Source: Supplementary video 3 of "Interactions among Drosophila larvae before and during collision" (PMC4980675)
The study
The authors film freely crawling third-instar Drosophila larvae on agar and test how they behave near and in contact with other larvae. They use FIM2c, a two-colour method based on frustrated total internal reflection: light enters a larva where it touches the agar; one camera records scattered infrared light, another GFP fluorescence.

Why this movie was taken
It belongs to the description of the imaging method, not the collision experiments. One larva, nrv2-Gal4; UAS-GFP (label "nrv2>>GFP"), is shown in a single greyscale panel from the GFP camera. Excitation is by what the authors call UV light (LEDs, dominant wavelength 470 nm). Bright areas are light passing the GFP filter. The nrv2-Gal4 driver is used to express GFP in a small subset of glia; in the peripheral nervous system these are wrapping glial cells of the abdominal nerves. Taken at 20 frames/s, 380 pixels per larval length; no scale bar is stated. The file contains repeated frames. The authors describe an asterisk, an arrow and a plus as added markers.

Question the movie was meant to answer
How much internal detail can be made out in a freely crawling larva with GFP restricted to a few cell types?

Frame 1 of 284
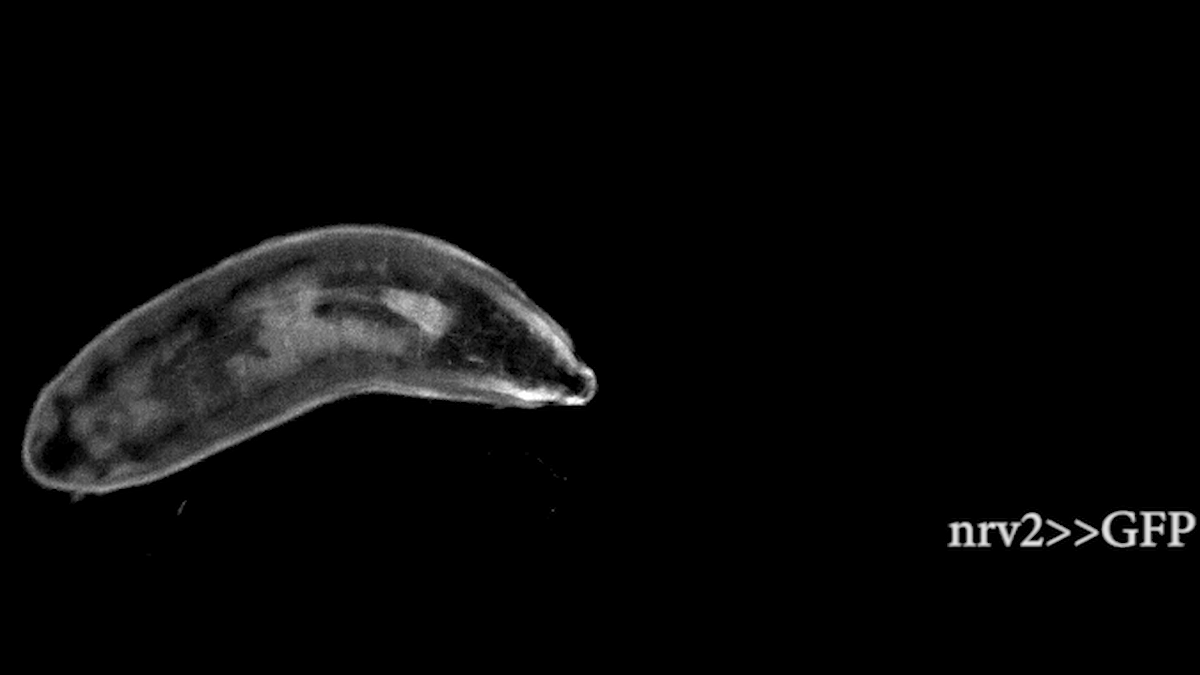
A third-instar larva moves by passing waves of segmental body-wall muscle contraction along a fluid-filled body. The ventral nerve cord patterns these waves, and its motor axons reach the muscles through the segmental nerves, which also carry sensory axons back. Within the abdominal nerves, wrapping glia ensheathe the axons. Here nrv2-Gal4 drives GFP in these glia and in a small subset of other glia, so signal can come from the nervous system while the animal behaves. The test is whether such sparse labelling can be followed through an intact, deforming body wall.

At this moment the larva is bent along its length, with the tapered end, probably the head, narrow and extended and the rear broad. Longitudinal muscles are probably shorter on the concave flank, as in a turn or head sweep, though one frame cannot show whether a wave is under way. A compact bright body in the front half lies about where the central nervous system should be and may be its labelled glia, but gut or another organ is not excluded. The diffuse mid-body glow and bright cuticle edge, strongest near the head, need not be glial: gut contents and cuticle can autofluoresce or scatter light. No individual abdominal nerve can be traced with confidence yet.

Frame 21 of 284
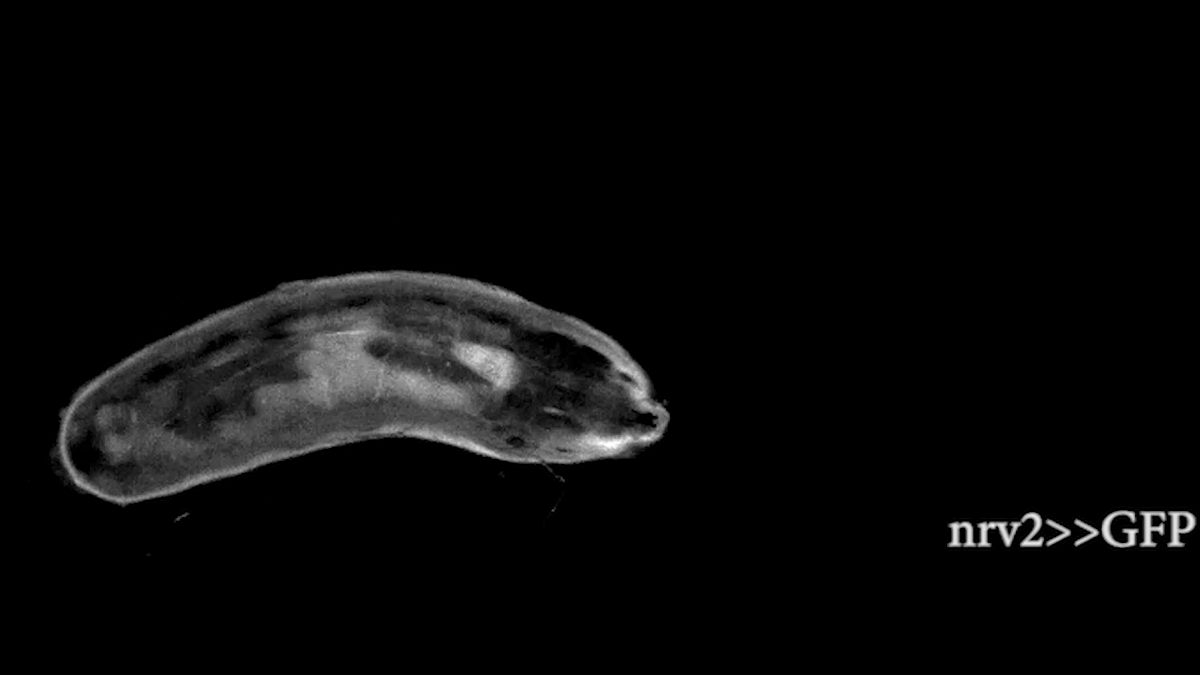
The larva completes much of a forward stride, with the rear moving first and the front following. The tail is drawn forward early while the head stays nearly in place, so the body briefly shortens. The head then blunts, and the anterior segments and tip advance, leaving the animal longer than before. This order fits a tail-to-head peristaltic wave, in which segmental muscle contraction and internal fluid pressure probably lift and carry the body forward, although individual segment contractions are not resolved. The bend eases slightly but persists, so the larva is crawling while curved.

The compact bright body moves forward mainly late, with the anterior segments. Just before they surge it shortens by nearly a fifth and brightens, then begins to recover, as a soft organ would if the passing contraction squeezed or tilted it. That supports a discrete organ, most likely the CNS with its labelled glia. Fine bright lines now appear behind it, some running lengthwise. They may be wrapping glia of abdominal nerves, but they come and go with posture and contact, and tracheae remain possible. The broader mid-body mass shifts and deforms, as gut would.

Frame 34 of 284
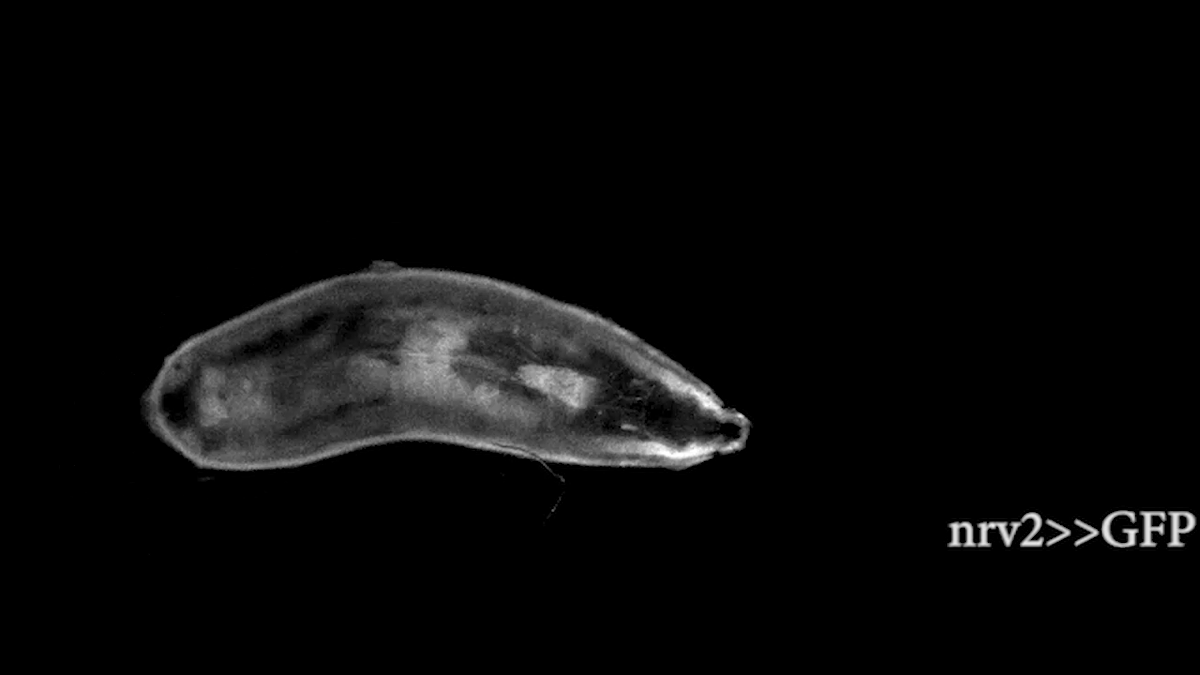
The larva finishes one forward extension and begins the next stride. The head end extends first while the tail barely moves, so the body lengthens; then the tail is drawn forward and the animal shortens again. This fits the front finishing one peristaltic wave and posterior muscles starting another, though no single segment's contraction is resolved. The head blunts and narrows twice, probably as its tip telescopes in and out. The tail follows the curve, and the body straightens slightly.

The compact bright body advances with the anterior segments, then continues more slowly as the tail catches up. It now looks longer, broad in front and tapering behind, a shape that fits a CNS with its nerve cord, although tilt or altered contact could also change its outline. Fine lines run behind it, and branching ones become clearer ahead of it. The rear lines fit nerves bearing labelled glia leaving the cord; the branching ones could be nerves or tracheae.

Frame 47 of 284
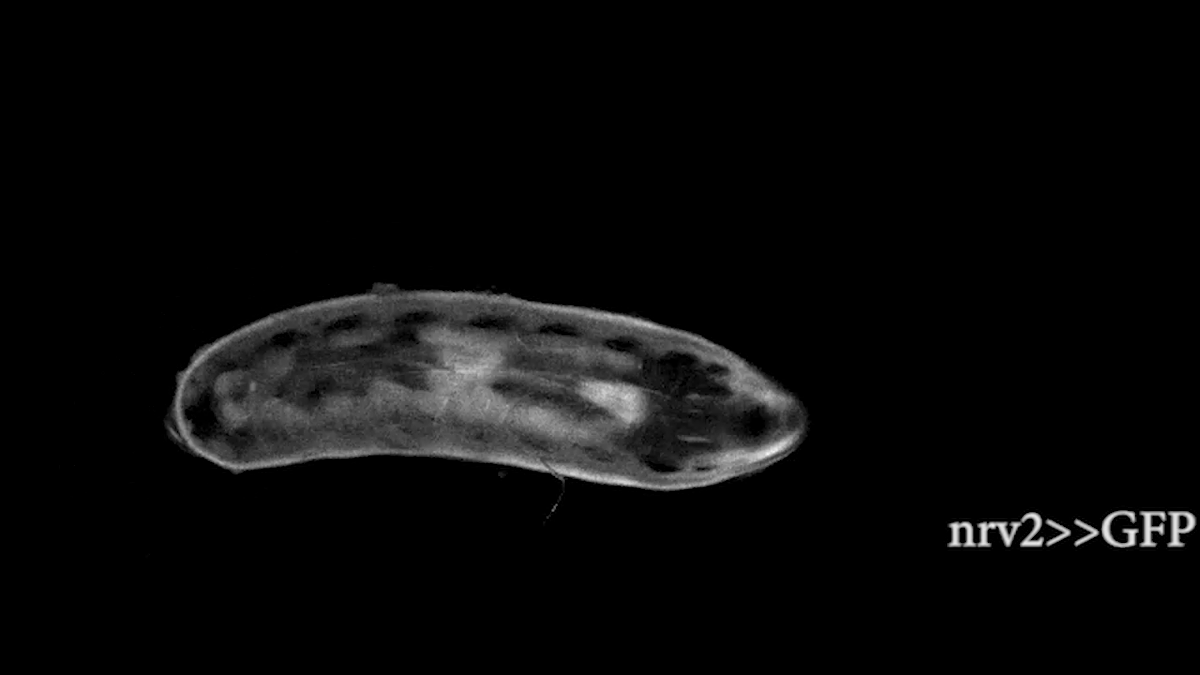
A peristaltic wave now seems to reach the front and complete the stride. The tail end creeps forward early while the head stays almost fixed. The bulge on the convex flank shifts forward, with a dark band along the flank travelling from rear to thorax, and the anterior segments then widen. Only late do they surge ahead, with the narrow, stepped head tip merging into a blunt cone. The contracting posterior and middle segments probably push hemolymph forward, inflating the front as its muscles shorten and then release. The bend eases further, so the animal is steering little.

The probable CNS stays nearly still until the anterior segments move, then travels with them. Just before that it shortens by about a sixth, rounds off at the rear and brightens, as in the previous stride, and its taper then starts to return. It therefore seems tethered within the front half and briefly compressed or tilted as the wave passes. The mid-body mass instead deforms and slips slightly backward before advancing, more like gut. A fine lengthwise line crossing it persists across several postures, which fits an abdominal nerve with wrapping glia, though a trachea remains possible. Dark patches repeat along the convex flank, probably reflecting segmental body-wall organisation.

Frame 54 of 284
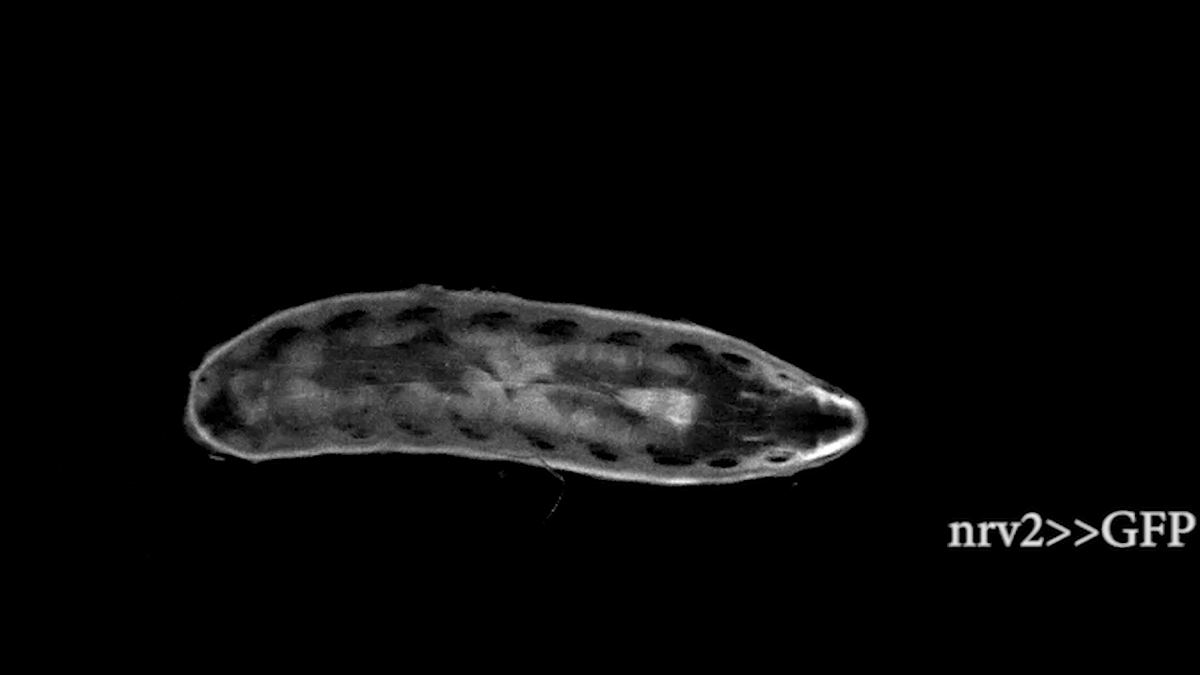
The larva extends its front in two steps as the wave described earlier probably runs out through the thoracic segments. The head tip shoots forward and narrows, holds its place while it rounds up, then narrows and advances again. The tail creeps forward far less, so the animal lengthens, slims and straightens further. Released anterior muscles and hemolymph pressure probably drive the extension. The pause with rounding fits the head tip partly retracting, perhaps as the mouth hooks grip, though they are not resolved.

The probable CNS keeps an almost constant distance from the head tip through both steps, showing firm coupling to the anterior body. Its taper now leads into a fine line reaching the mid-body, where other lines converge. This is better evidence for nerves with labelled wrapping glia than isolated lines were, although neither glial identity nor axons are resolved. The dark patches now run along both flanks in a segment-like series, supporting body-wall segmentation rather than an effect of the bend.

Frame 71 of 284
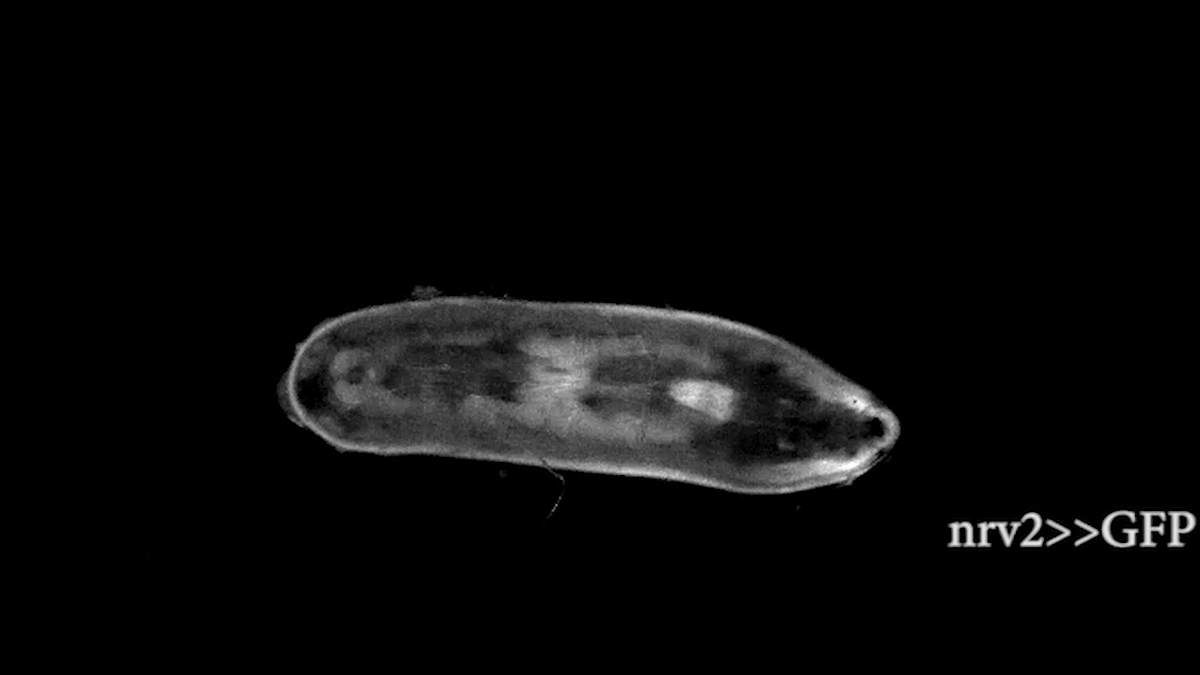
The larva starts a new stride from the rear. The head tip makes one last small advance and narrows, then almost stops, while the tail narrows to a point, is quickly drawn forward, rounds up and then barely moves. The body shortens, as expected when posterior longitudinal muscles contract against an anchored front. The mid-body mass shifts forward with the tail, well before any comparable head advance. In other studies of larvae, head and tail appear coupled through the body fluid, called visceral pistoning (PMC6636753), which would fit.

By the end the anterior segments have widened, probably from displaced hemolymph and approaching contraction. The probable CNS brightens slightly as its rear taper retracts into a blunt outline and its length falls by nearly a fifth, much as in the two previous strides. The cord is probably compressed or tilted as the wave arrives; simply lifting away from the agar would more likely dim it.

The flank patches fade along nearly the whole body as the tail contracts, so I should qualify my earlier reading: their spacing may be segmental, but their darkness probably depends on pressure and contact.

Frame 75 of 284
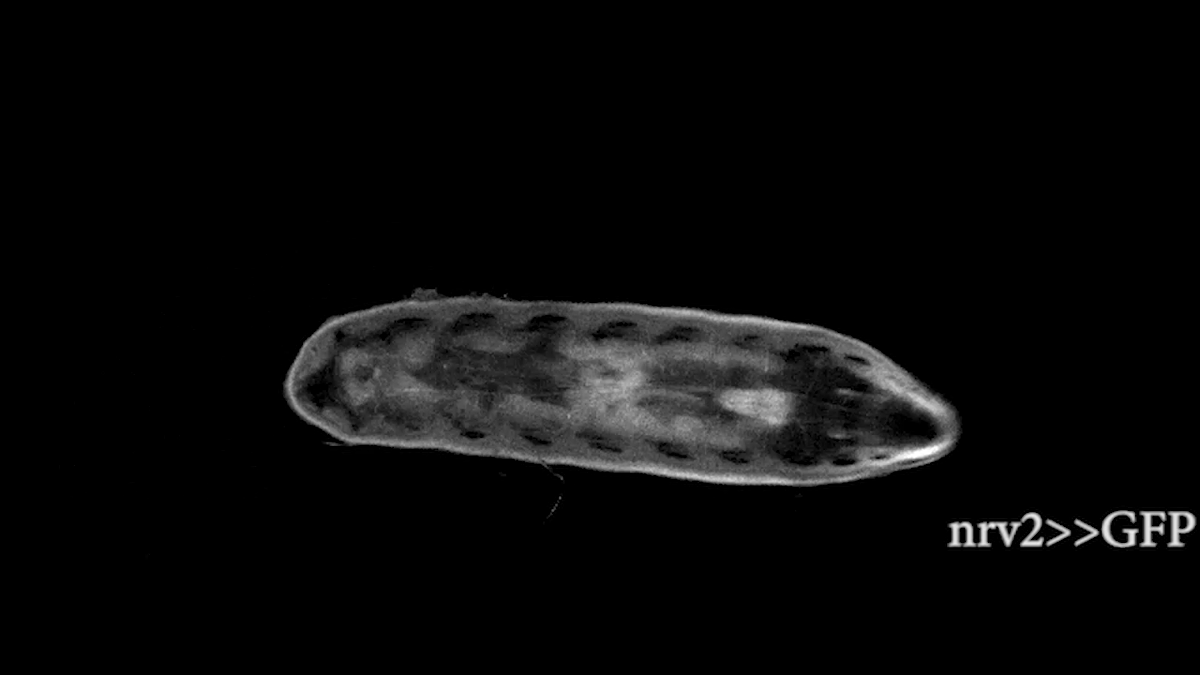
The larva carries the stride from its planted tail through to its head. The tail and the ring-like structure just inside it hardly move, while the mid-body mass and the probable CNS advance steadily and together. The head tip creeps at first, then surges forward and tapers, so the animal lengthens and its rear slims. Middle and anterior muscles are probably contracting and then releasing in sequence, with displaced hemolymph helping to push out the front; the contractions themselves are not resolved.

The probable CNS briefly closes on the head tip before the surge restores the gap, so my "firm coupling" was too strong: it is probably tethered with some slack.

The flank patches return first mainly at the rear, then forward to the thorax, as expected if body-wall tension or contact with the agar recovers behind a passing wave. A pair of short bright streaks sharpens behind the head, in roughly mirrored positions. These could be anterior nerves or other paired tissue; glial identity is not shown.

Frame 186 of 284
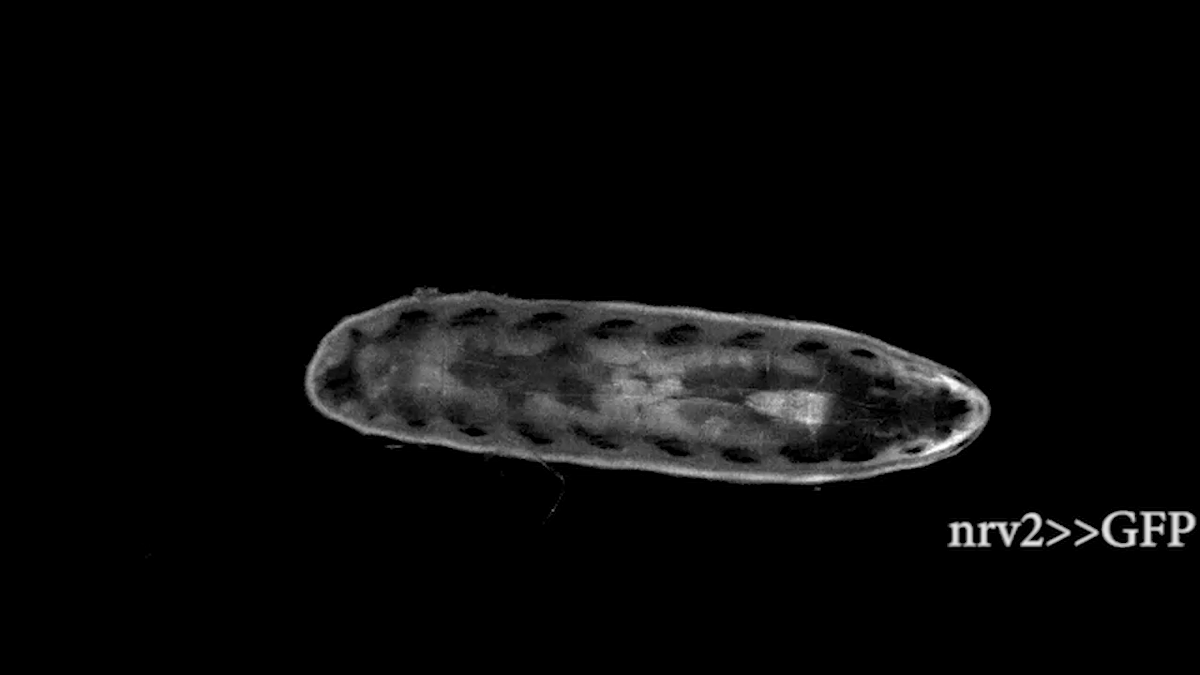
The larva completes its forward extension and probably begins gathering its tail for the next stride. The head tip advances and narrows to a point, then rounds up and slips back slightly as the tail creeps forward. The authors' markers appear on a held image that fills most of this interval, so it shows no behavioural pause. In their legend the plus marks the ventral nerve cord, the asterisk the segmental abdominal nerves and the arrow one nrv2-positive glial cell. This supports the compact bright body beside the plus as the CNS, specifically its nerve cord, and the fine lengthwise lines of the rear abdomen as nerves with wrapping glia.

The mid-body mass and probable CNS move forward by about 5% of body length past most flank patches, which stay nearly fixed on the agar. The viscera therefore seem to slide within a planted body wall. The cell under the arrow, a short bright fleck with a thin process, stays put with the patches rather than moving with the viscera. A glial cell on a nerve branch held to the body wall would behave this way.

The probable CNS lengthens and regains its rear taper, so its earlier blunting was reversible. A short bright process leaves its front corner, with a fine curved line on the opposite side; these could be nerve roots bearing labelled glia, although imaginal discs or tracheae are possible.

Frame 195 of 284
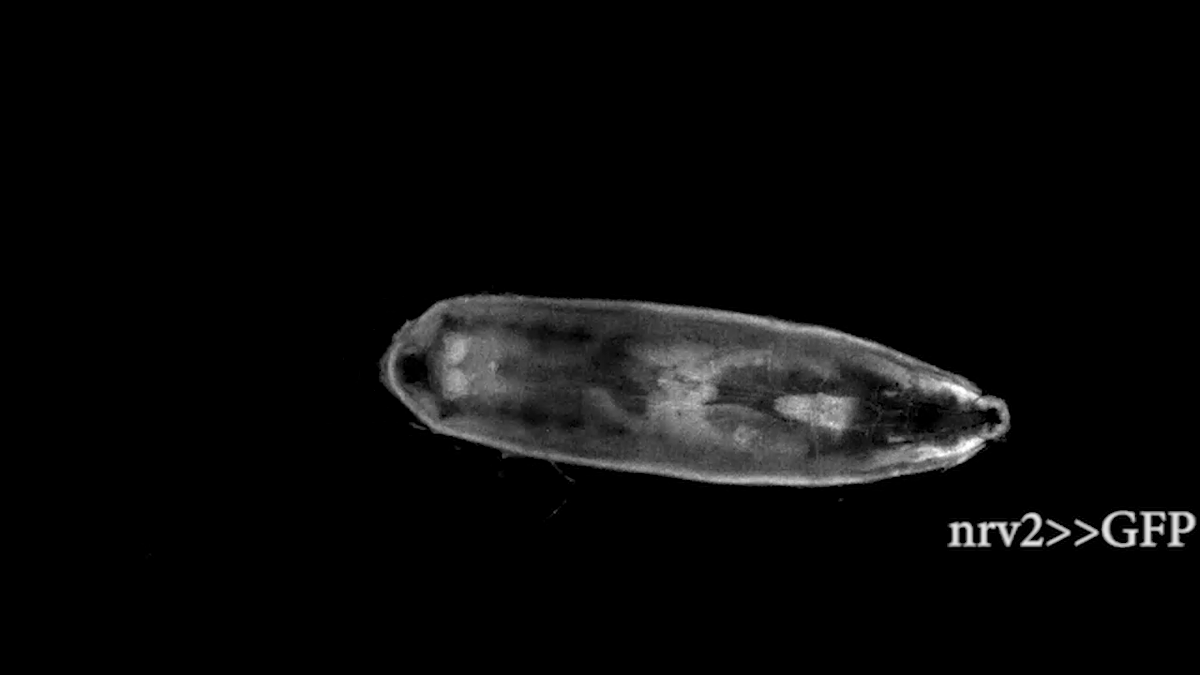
The larva begins the next stride by pulling its tail in against a head that has just found its hold. The head tip makes a last advance, narrows into a small stepped knob and stops, perhaps as the mouth hooks grip. The tail keeps coming forward, first tapering to a cone with lengthwise dark streaks, probably folds in contracting terminal segments, then blunting. The body shortens.

The mid-body mass advances more than the probable CNS, which moves only slightly, so the gut is probably being carried ahead of the main body-wall wave by the tail, as in the earlier stride. The flank patches fade at the rear first and then toward the head, which supports their dependence on pressure and contact.

A pair of bright lobes appears abruptly just ahead of the tail. This is too fast for new GFP expression; contraction probably presses paired tissue, such as the anal pads or fat body, toward the agar. Brightness alone therefore does not identify glia.

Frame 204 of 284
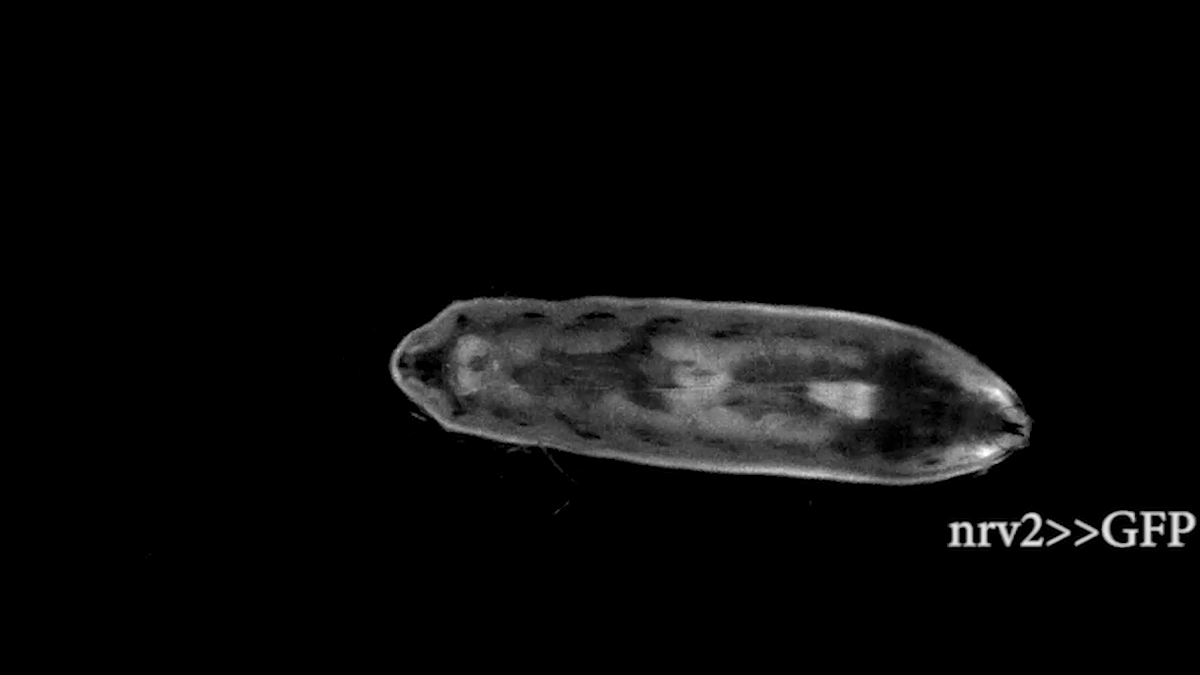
The peristaltic wave now seems to reach the front. The tail creeps in slightly and stops, while the anterior segments widen and, late in the interval, move forward around the stepped head knob, which telescopes into a blunt cone. Thoracic muscles are probably shortening there, with displaced hemolymph swelling the front. Flank patches return in the rear half first, again suggesting that body-wall tension or contact recovers behind the wave.

The tissue between the probable CNS and the head darkens, and the paired streaks blur out, probably because these segments lift from the agar. The probable CNS stays bright and sharp-edged as it moves forward late with them. That fits strong emission from GFP-labelled glia more than surface scatter, though it does not prove it.

Ahead of the tail, the paired lobes close into a ring around a dark centre. This favours anal pads around the anus over fat body, and probably a non-glial signal.

